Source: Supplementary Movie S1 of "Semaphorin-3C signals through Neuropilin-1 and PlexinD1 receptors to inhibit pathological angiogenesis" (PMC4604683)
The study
The authors test how the secreted protein Sema3C acts on endothelial cells, using human umbilical vein endothelial cells (HUVEC) in culture and mouse retinas. Cultured cells are given medium conditioned by pericytes that express either Sema3C or, as control, GFP.

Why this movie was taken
It is one of a pair (S1 and S2) comparing control medium with Sema3C medium, without added VEGF. The caption does not say which treatment this is; from the order it is probably the control, but this is unsure. HUVEC were transduced with an adenovirus for VE-cadherin-GFP (green), an adherens junction protein of endothelial cells, and plated in ibidi slides. Brightness may differ between cells with expression level. Single panel, wide-field microscope, 20x, 37°C, 60 frames, printed clock from 0 to 59 min, so about 1 min per frame. No scale bar in the frames.

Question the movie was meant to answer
Where is VE-cadherin-GFP in the cells over about one hour in this medium, and do the contacts between cells change or stay the same?

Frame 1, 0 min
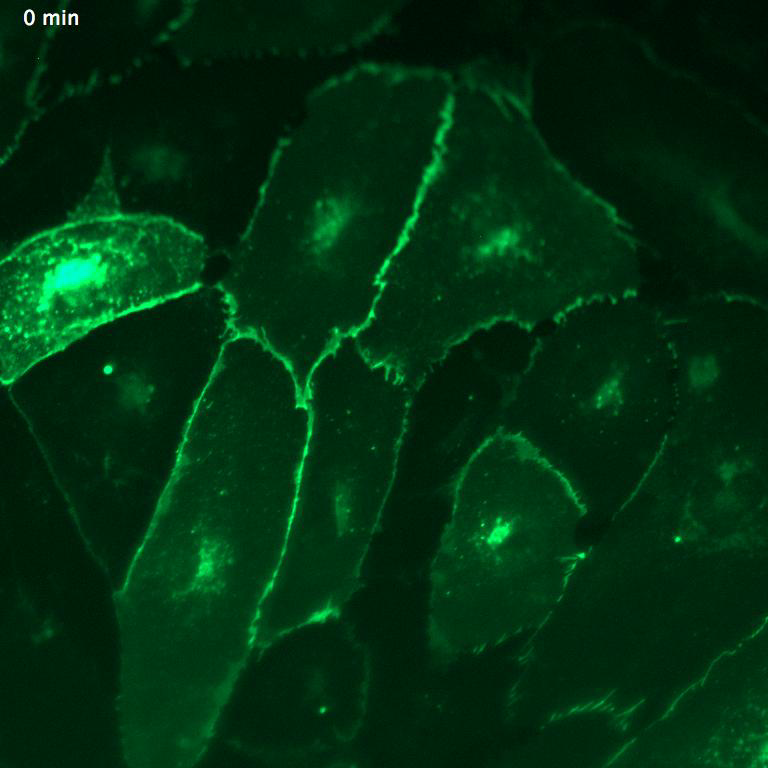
These HUVEC form a sheet like the inner lining of a vessel, and VE-cadherin holds it together. Its extracellular domains bind those of the neighbouring cell, while its tail links through catenins to actin. In endothelium generally, newly made VE-cadherin travels through the Golgi to the surface, and endocytosis removes it; the balance of delivery, removal and actomyosin pull sets how tight a junction is. The movie asks whether this conditioned medium, without added VEGF, leaves that balance intact or loosens contacts within an hour.

At the start the cells are largely joined. VE-cadherin-GFP runs as nearly continuous lines along the elongated central cells, whereas other borders are serrated or broken into short fingers, which suggests junctions under pulling force or being remodelled. Small dark openings lie where several cells meet, such as at the tip of the brightest cell, and are probably gaps, though dim, poorly transduced cells can also look empty. Most labelled cells hold a pool beside the nucleus, probably Golgi. The brightest cell also contains many puncta, possibly transport or endocytic vesicles, but its high expression may exaggerate them. It also bears a pointed, faintly labelled membrane extension, probably lying over or under its neighbour. One frame cannot show whether any of this is changing.

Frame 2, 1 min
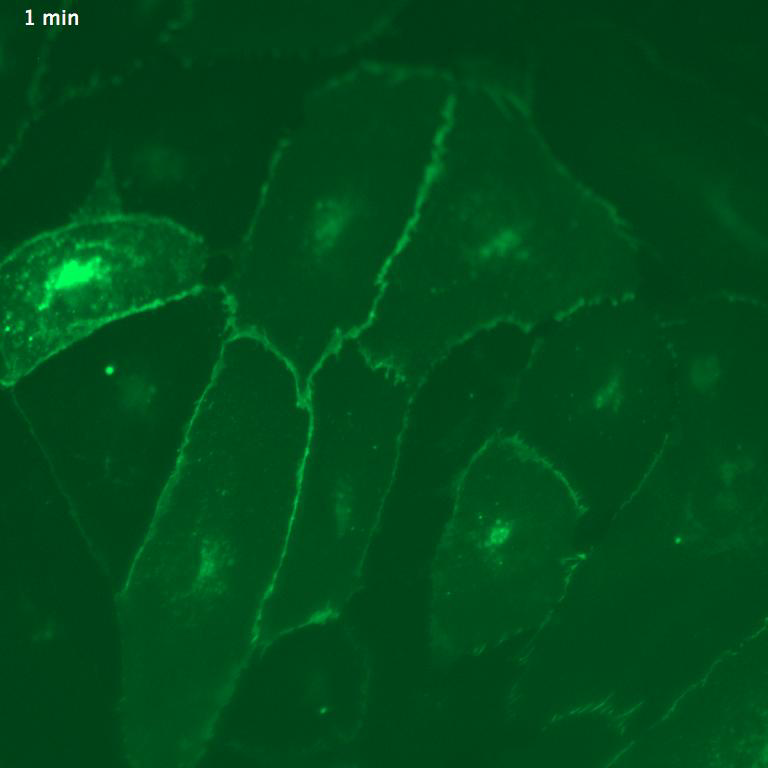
The junctions hold steady over this first minute. Each border keeps its course and character: the lines along the elongated central cells remain nearly continuous, the serrated borders keep their short fingers, and the opening at the tip of the brightest cell is still there at about the same size. The dimmer junctions should not be read as VE-cadherin loss, because contrast falls across the whole field at once while the background rises even in the openings, which points to an imaging or display change.

The perinuclear pools also stay in place, as expected if they are Golgi. In the brightest cell the puncta form a somewhat different pattern, with a few distinct ones near its outer edge. Vesicles can move micrometres within a minute, so this may be trafficking, but the lower contrast, or a small focus change, could also hide some and prevents tracking individual ones. Junctional VE-cadherin probably still turns over here, but a steady border cannot show its rate.

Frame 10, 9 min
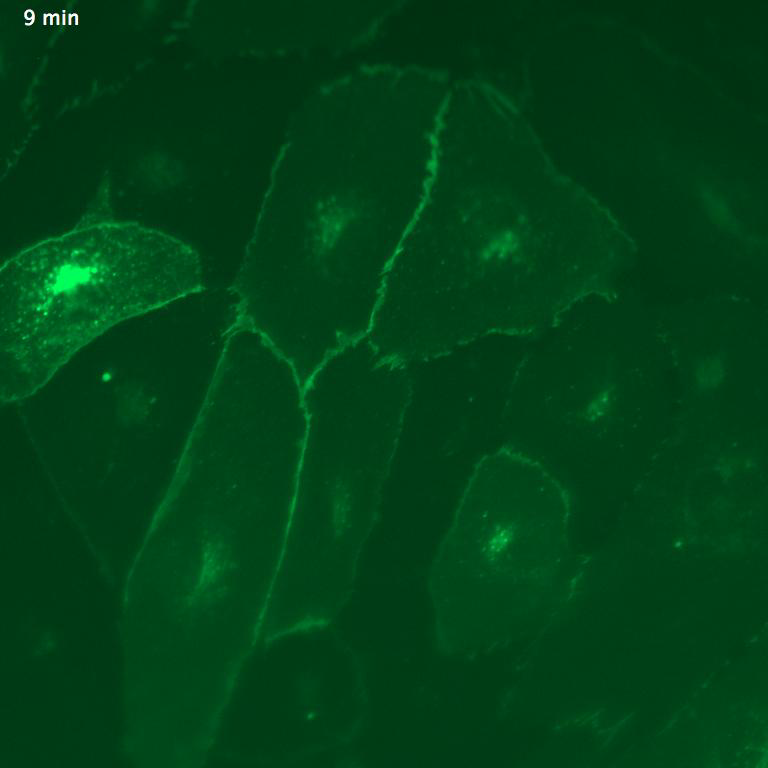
The monolayer is exchanging openings rather than simply holding: small gaps at the vertices close while a weakly labelled border comes apart. The dark opening at the brightest cell's tip loses the fine VE-cadherin arc that bounded it and merges with the dim cell above between about 6 and 9 min, and an opening under the upper right cell is gone too, probably covered by spreading membrane. Endothelial cells are known to close spontaneous gaps with small lamellipodia [PMC7815704].

Farther right, the border of the dim cell with a clear perinuclear pool breaks from a line into beads. Its VE-cadherin falls by about two thirds relative to the central junctions, which the darkening of the whole field cannot explain, and a narrow dark slit appears beside it. Finger-like contacts near there thin as well.

Membrane also retracts. The brightest cell's tip and its neighbour's corner draw apart, with short VE-cadherin spikes left on the neighbour's side, and the strong VE-cadherin link between them weakens sharply after 6 min. The right-hand cell beside the beaded border rounds its pointed flank and the upper right cell shortens its lower corner. Actomyosin pull or weaker adhesion could come first. The central lines stay nearly continuous.

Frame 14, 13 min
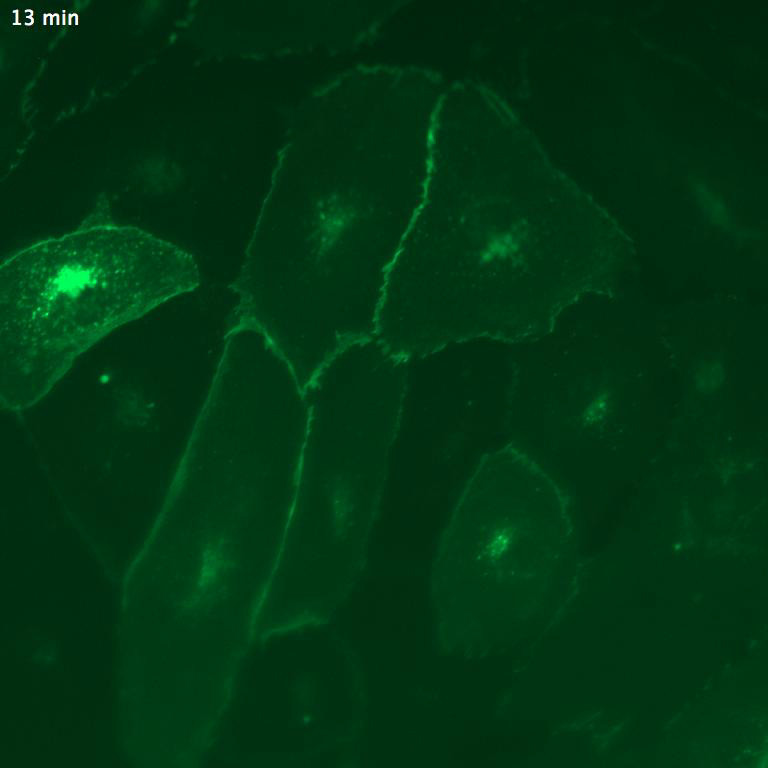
A four-cell meeting point is being rearranged as the brightest cell draws away from its neighbour. Its pointed tip blunts and its membrane extension shortens, and the dim cells above and below, each with its own perinuclear pool, now face each other across the space. The faint VE-cadherin strand that crosses from the tip to the neighbour's corner is therefore probably the new short border between these dim cells, although a thin tether could look the same. The separation need not be a hole.

Where the upper left cell meets the two elongated cells below, the VE-cadherin line dims and kinks just under the vertex. It does not break completely, and it was about as weak there at the start, so this is probably an ordinary fluctuation and not clear evidence of new tension. In other HUVEC monolayers gaps open preferentially at vertices [PMC6497229], which is why a weak spot there deserves attention.

The upper right cell's lower edge has become more scalloped, as when membrane draws in between remaining anchorage points. At the far right the dark slit along the beaded border has widened, probably a real opening between dim cells. The perinuclear pools persist.

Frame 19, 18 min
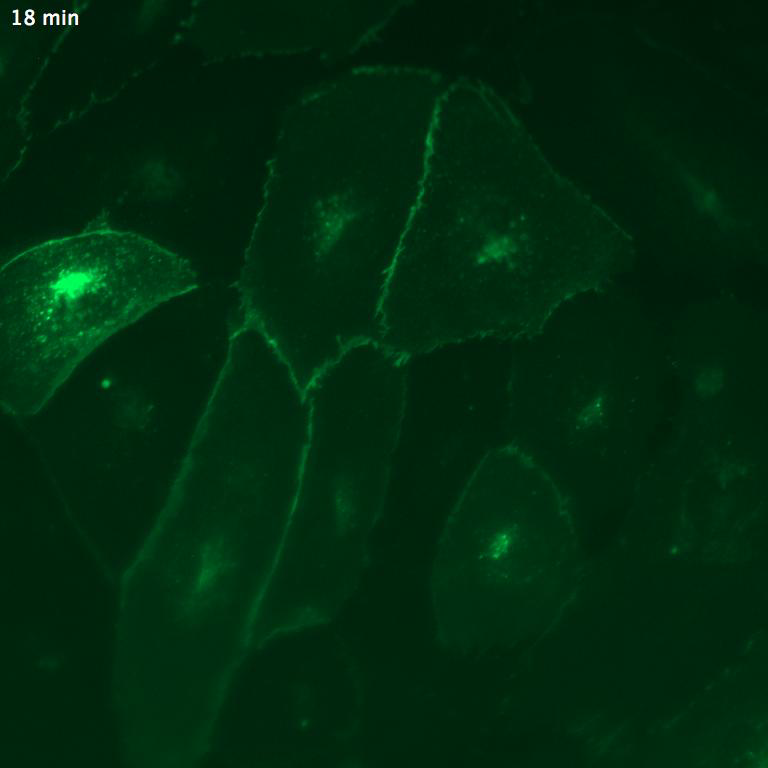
The central junctions keep adjusting while openings enlarge at the right. The VE-cadherin line between the two elongated cells weakens a little more near 16 min and then runs almost to the vertex again, so that weak spot fluctuates over minutes instead of tearing. The border between the two upper cells has lost its kinks and become straighter, which suggests pull along it. The upper left cell's outer flank has shifted slightly outward, so not every edge is retracting.

The brightest cell draws in the upper side of its end, which has changed from blunt to an oblique, toothed edge with a pointed tip facing its neighbour. The faint VE-cadherin strand still starts at this tip and separates the dim cells above and below, as a short border between them would; adhesion there may hold the tip while membrane beside it withdraws. Its membrane extension has shortened further.

Beyond the upper right cell's corner, which has retreated slightly, a space darker than any surrounding cell has spread between it and the dim cells, and the slit farther down persists. These are probably true openings, though membranes are not labelled separately. The perinuclear pools remain.

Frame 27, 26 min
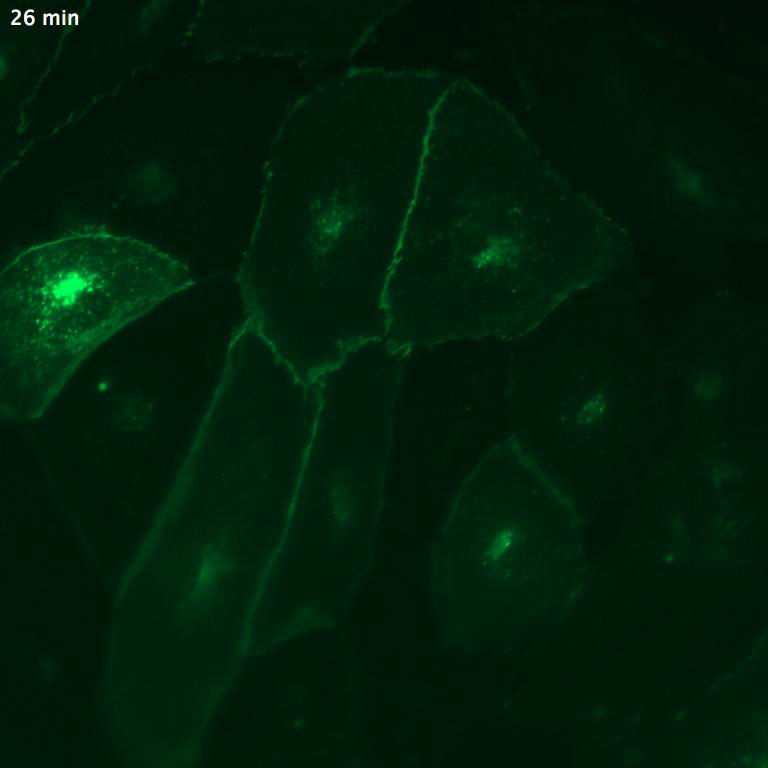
The well-labelled cells keep remodelling their contacts without parting, but the dim cells around them are separating in places. The dark space beyond the upper right cell's corner and the slit along the right-hand dim cell have both enlarged. VE-cadherin there is reduced to scattered beads, as expected if adhesion fails locally under pull. The slender corner of a cell above, which had overlapped the top of the upper right cell, is now detached from it.

Where the upper left cell meets the elongated pair, the vertex has shifted toward the upper cell and its border with the right elongated cell has gone from a smooth arch to a lower, jagged line. The junction between the two upper cells stays continuous and reaches the lower vertex more clearly. Uneven actomyosin pull, with adhesion re-forming as borders slide, would explain this.

Retraction is not one-way. The upper right cell's scalloped lower edge has straightened as the notch filled in, so probably anchors released and membrane spread between them. The right-hand cell has a pointed top again, where a faint border meets it. The brightest cell's tip retreats only a little while the strand between it and the neighbour lengthens. The perinuclear pools persist.

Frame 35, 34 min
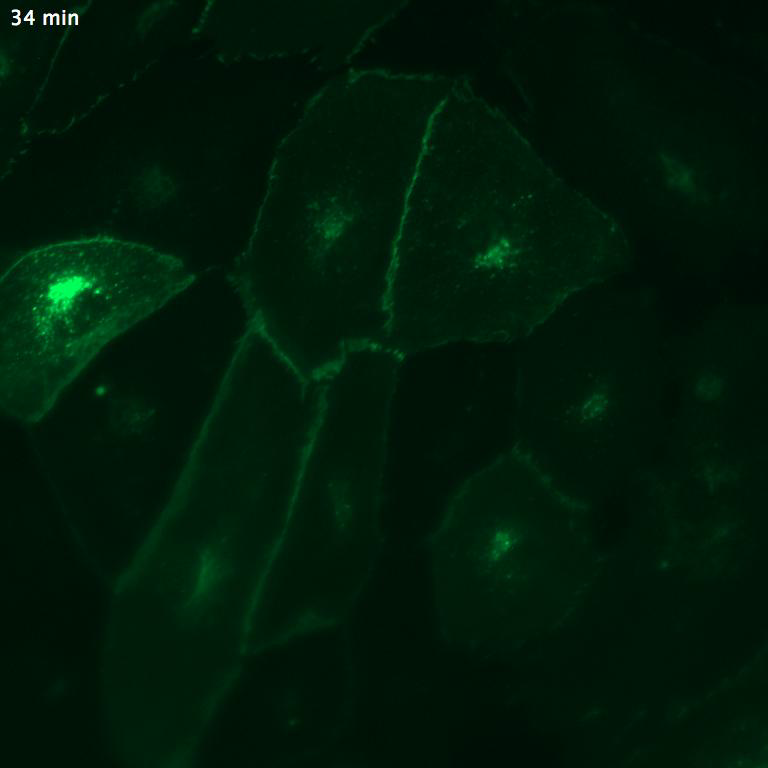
The cells are shifting VE-cadherin at their vertices while the long central borders hold. Beneath the upper left cell, its border with the right elongated cell has changed from a jagged line into a stepped one with a broad VE-cadherin patch, probably overlapping membranes. The left elongated cell's upper border now ends slightly short of this patch. The junction between the two upper cells fades near both ends, although its middle stays continuous. Local dimming does not prove an opening.

A clearer opening has appeared at the top, where a dark wedge separates the upper right cell from the slender neighbour corner that used to overlap it. The space beyond its other corner persists too.

The upper left cell's outer flank has drawn in slightly, leaving short spikes near its lower corner, which itself reaches a little toward the brightest cell. The brightest cell's tip no longer retreats in this interval; a notch deepens beside it while the strand from the tip persists. A faint border meets the right-hand cell's apex, so dim neighbours probably pull there as it rounds.

VE-cadherin in the junction between the upper cells has declined relative to their Golgi-like pools, which hold steady. Less protein at the border, through slower delivery or more endocytosis, would explain this, but the images cannot tell which.

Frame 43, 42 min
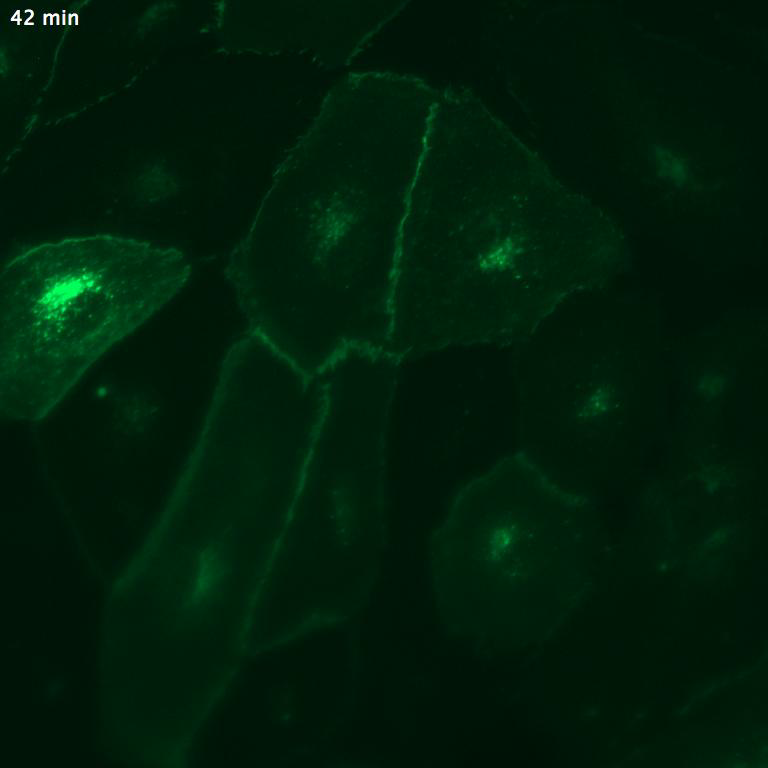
The cells are redrawing their borders by spreading as well as retracting. The left elongated cell pushes its upper shoulder outward over a dim neighbour's territory, so its once straight flank now bends. This builds gradually, probably because tension there relaxes and membrane advances. The flank keeps its VE-cadherin line, though diffusely, so the border appears to move rather than break. The upper left cell does both: the upper part of its outer flank draws in, with VE-cadherin frayed into oblique streaks, while its lower corner bulges toward the brightest cell.

Beneath the upper left cell, the broad VE-cadherin patch has narrowed into a zigzag line, consistent with overlapping membranes sliding apart. The junction between the two upper cells comes closer to that line again, so its fading there was at least partly reversible. At its other end, the vertex has shifted toward the upper left cell and still shows a weak spot.

The brightest cell's tip has drawn back slightly and become blunter. The faint strand, probably the border between the dim cells above and below, still runs from it to the neighbour, after thinning at the neighbour's end around 34-40 min. The dark wedge at the top and the space beyond the upper right cell's corner remain open.

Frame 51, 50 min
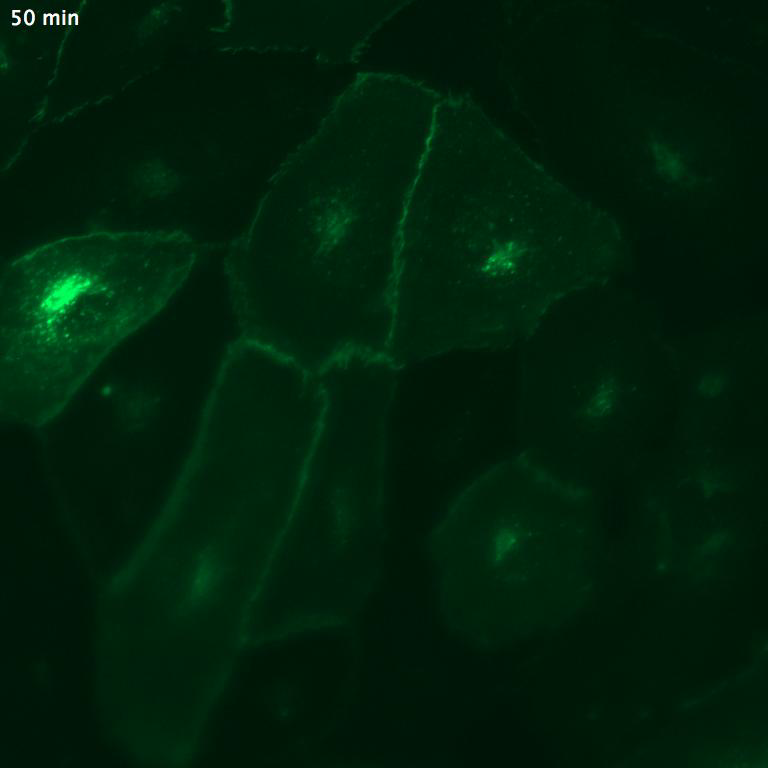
The brightest cell has switched from retracting to spreading at its tip. Membrane fills the notch along its upper edge, mostly in the later minutes, and the end advances slightly toward its neighbour, whose corner has bulged out to meet it. The strand between them is now shorter and stronger. If it is the border between the dim cells above and below, then that border is shrinking as the two labelled cells approach, the reverse of the first ten minutes; a tether guiding the tip would look similar.

The left elongated cell keeps pushing its upper shoulder outward, and its border with the upper left cell now arches around that shoulder without losing its VE-cadherin line. The junction between the two upper cells again meets the borders at both ends, so those weak spots were reversible. Beneath them the zigzag has broadened into short fingers, probably overlapping membranes under uneven pull. The upper left cell continues to draw in the upper part of its outer flank.

The right-hand cell loses more of its apex, and the dark openings beside it, beyond the upper right cell's corner and at the top stay open. So contacts among the labelled cells move and re-form, while some among the dim cells do not recover.

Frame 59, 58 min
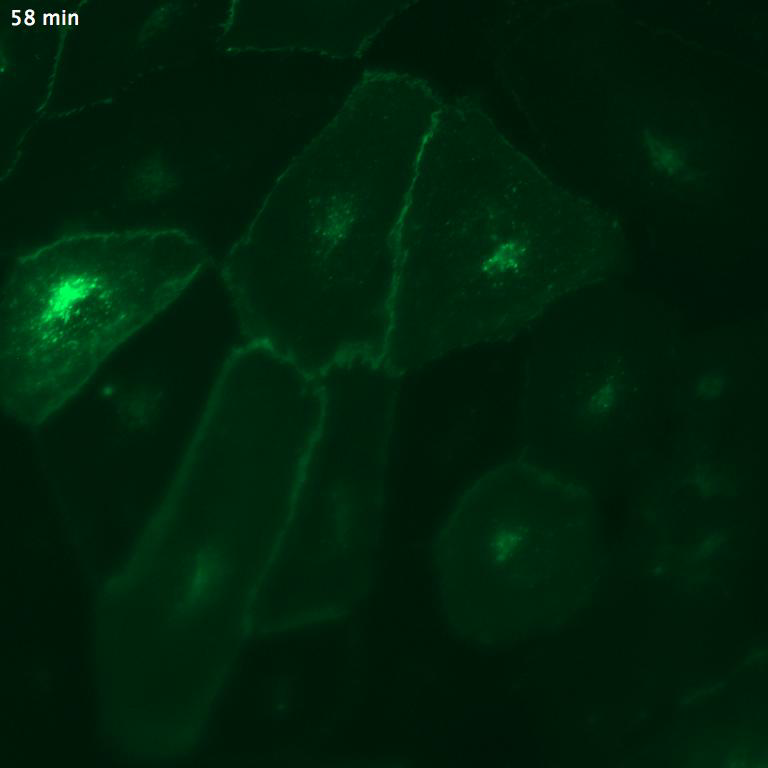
The brightest cell and its neighbour have almost met again. From about 53 min the brightest cell's blunt end sharpens into a point, the neighbour's facing corner also becomes pointed, and the strand between them shrinks to almost nothing. VE-cadherin signal across this meeting point returns to about its starting strength by 56-58 min, so contact has probably re-formed at the tip, though overlapping blur prevents certainty. The dim cells above and below would then have lost the border they gained earlier, a reversible four-cell neighbour exchange. A short VE-cadherin line inside the lower edge near the tip may be a membrane fold.

Elsewhere, the upper right cell fills the notch in its lower edge, and the line between the elongated cells becomes more kinked near its upper vertex. The right-hand cell's apex is rounded, with its faint border still attached.

Over the hour the main central borders persist while contacts remodel, often reversibly. Adhesion is not untouched: openings between the upper right cell and dim neighbours have opened or widened, and VE-cadherin at the central junctions has fallen relative to the steadier Golgi-like pools. Modest local gaps alongside lasting central contacts are compatible with control medium but do not identify it.

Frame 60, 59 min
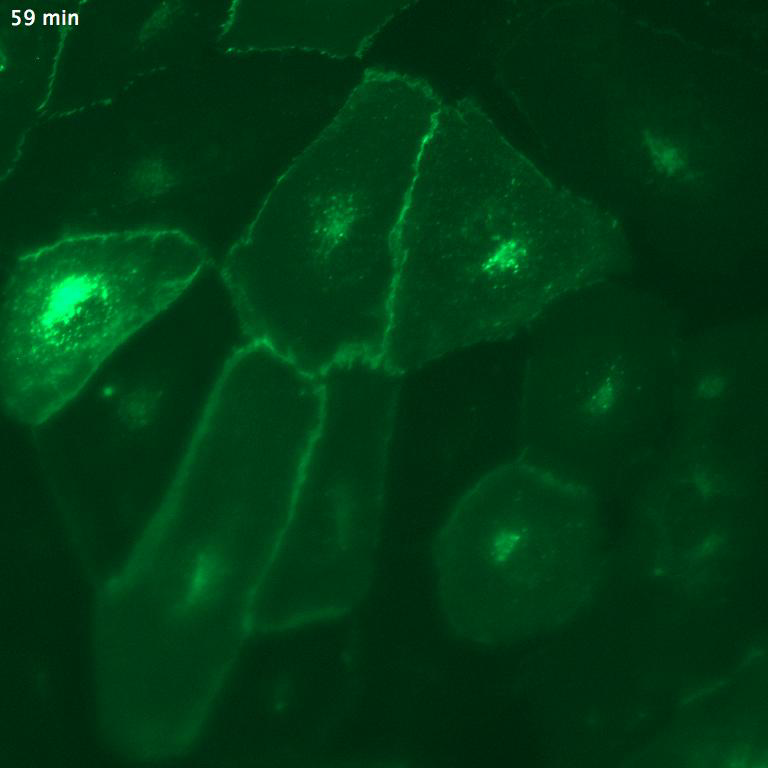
The contacts hold over this last minute: every border keeps its course, and the brightest cell's tip still meets its neighbour's corner at a point joined by VE-cadherin. The whole field brightened at once, background included, so the stronger junctions and larger-looking perinuclear pools do not mean new VE-cadherin.

The brighter image shows the faint cells better. The dark area below the brightest cell's tip holds a weak perinuclear pool and is bounded by a faint line running from that cell's lower corner to the left elongated cell, so it is a poorly transduced cell, and another lies above the tip. The approach at the tip is therefore most likely a labelled pair reshaping a vertex shared with these dim cells rather than closing a large hole.

Other dark areas remain darker than even the dimmest cells: the wedge at the top of the upper right cell, the space beyond its corner and the slit near the right-hand cell. These are probably real openings, although a very thin or unlabelled edge cannot be excluded.

The junction between the two upper cells remains continuous, but it is still weaker relative to the perinuclear pools than at the start.

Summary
These HUVEC hold together through VE-cadherin, which binds between neighbours and links through catenins to actin. In endothelium generally, delivery, endocytosis and actomyosin pull set junction strength. From 0 to 1 min the borders held. By 9 min small vertex openings had closed, the brightest cell had drawn away from its neighbour, and a dim right-hand border had broken into beads with a slit beside it. The elongated pair's upper vertex weakened and recovered repeatedly without a complete break. From 18 to 34 min dark openings spread beyond the upper right cell's corner and then at its top, and they stayed. Meanwhile the central borders slid, kinked and straightened while staying mostly continuous, and the left elongated cell pushed its shoulder outward. After 42 min the brightest cell spread back, and by 56-59 min it met its neighbour again at a point. The right-hand cell ended rounded. Perinuclear pools, probably Golgi, persisted. The main contacts were thus kept but remodelled, while some weaker ones opened; uneven tension, protrusion and renewed adhesion are the probable causes, none measured directly.

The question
Partly. VE-cadherin-GFP lies at cell borders and in perinuclear pools throughout, with puncta most abundant in the brightest cell. The central contacts persist but change shape (0, 26, 50, 59 min). Contacts do not all stay the same: the right-hand dim border loses about two thirds of its VE-cadherin relative to the central lines by 7-9 min and stays weak, whereas finger-like contacts at the lower right fade and partly return. The junction between the upper cells falls by roughly a third to a half relative to their pools, so the balance does shift, although the images cannot separate internalisation from reduced delivery, bleaching or focus. In the paired movie, many more borders come apart and larger dark spaces open between shortened cells. That contrast favours this one being the control, but it is one field each and neither movie states its treatment. Spontaneous gaps, mostly at vertices, are also known in other HUVEC monolayers [PMC6497229].

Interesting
First, the brightest cell and its neighbour lose contact at 6-10 min, a faint VE-cadherin strand separates them, and they meet again by 56-59 min. Because dim cells lie above and below, the strand is probably their short-lived shared border, making this a reversible neighbour exchange; a tether is the alternative. Moderately sure. A membrane marker in all cells would decide, and laser cutting of the strand would test tension.

Second, openings among the dim cells last while openings at some vertices close (0-9 versus 18-59 min). Gap fate may depend on how much VE-cadherin the border holds; fairly sure of the shapes, unsure of the cause. A dextran or substrate-access assay would confirm true gaps, and ROCK inhibition would test pull.

Third, the brightest cell's scattered puncta become fewer at its periphery and more concentrated near the nucleus by 50-59 min. This could reflect endocytic traffic, reorganised Golgi cargo or focus; low confidence. Surface antibody pulse-labelling, Golgi and endosome markers, and confocal stacks in low expressers would distinguish these.

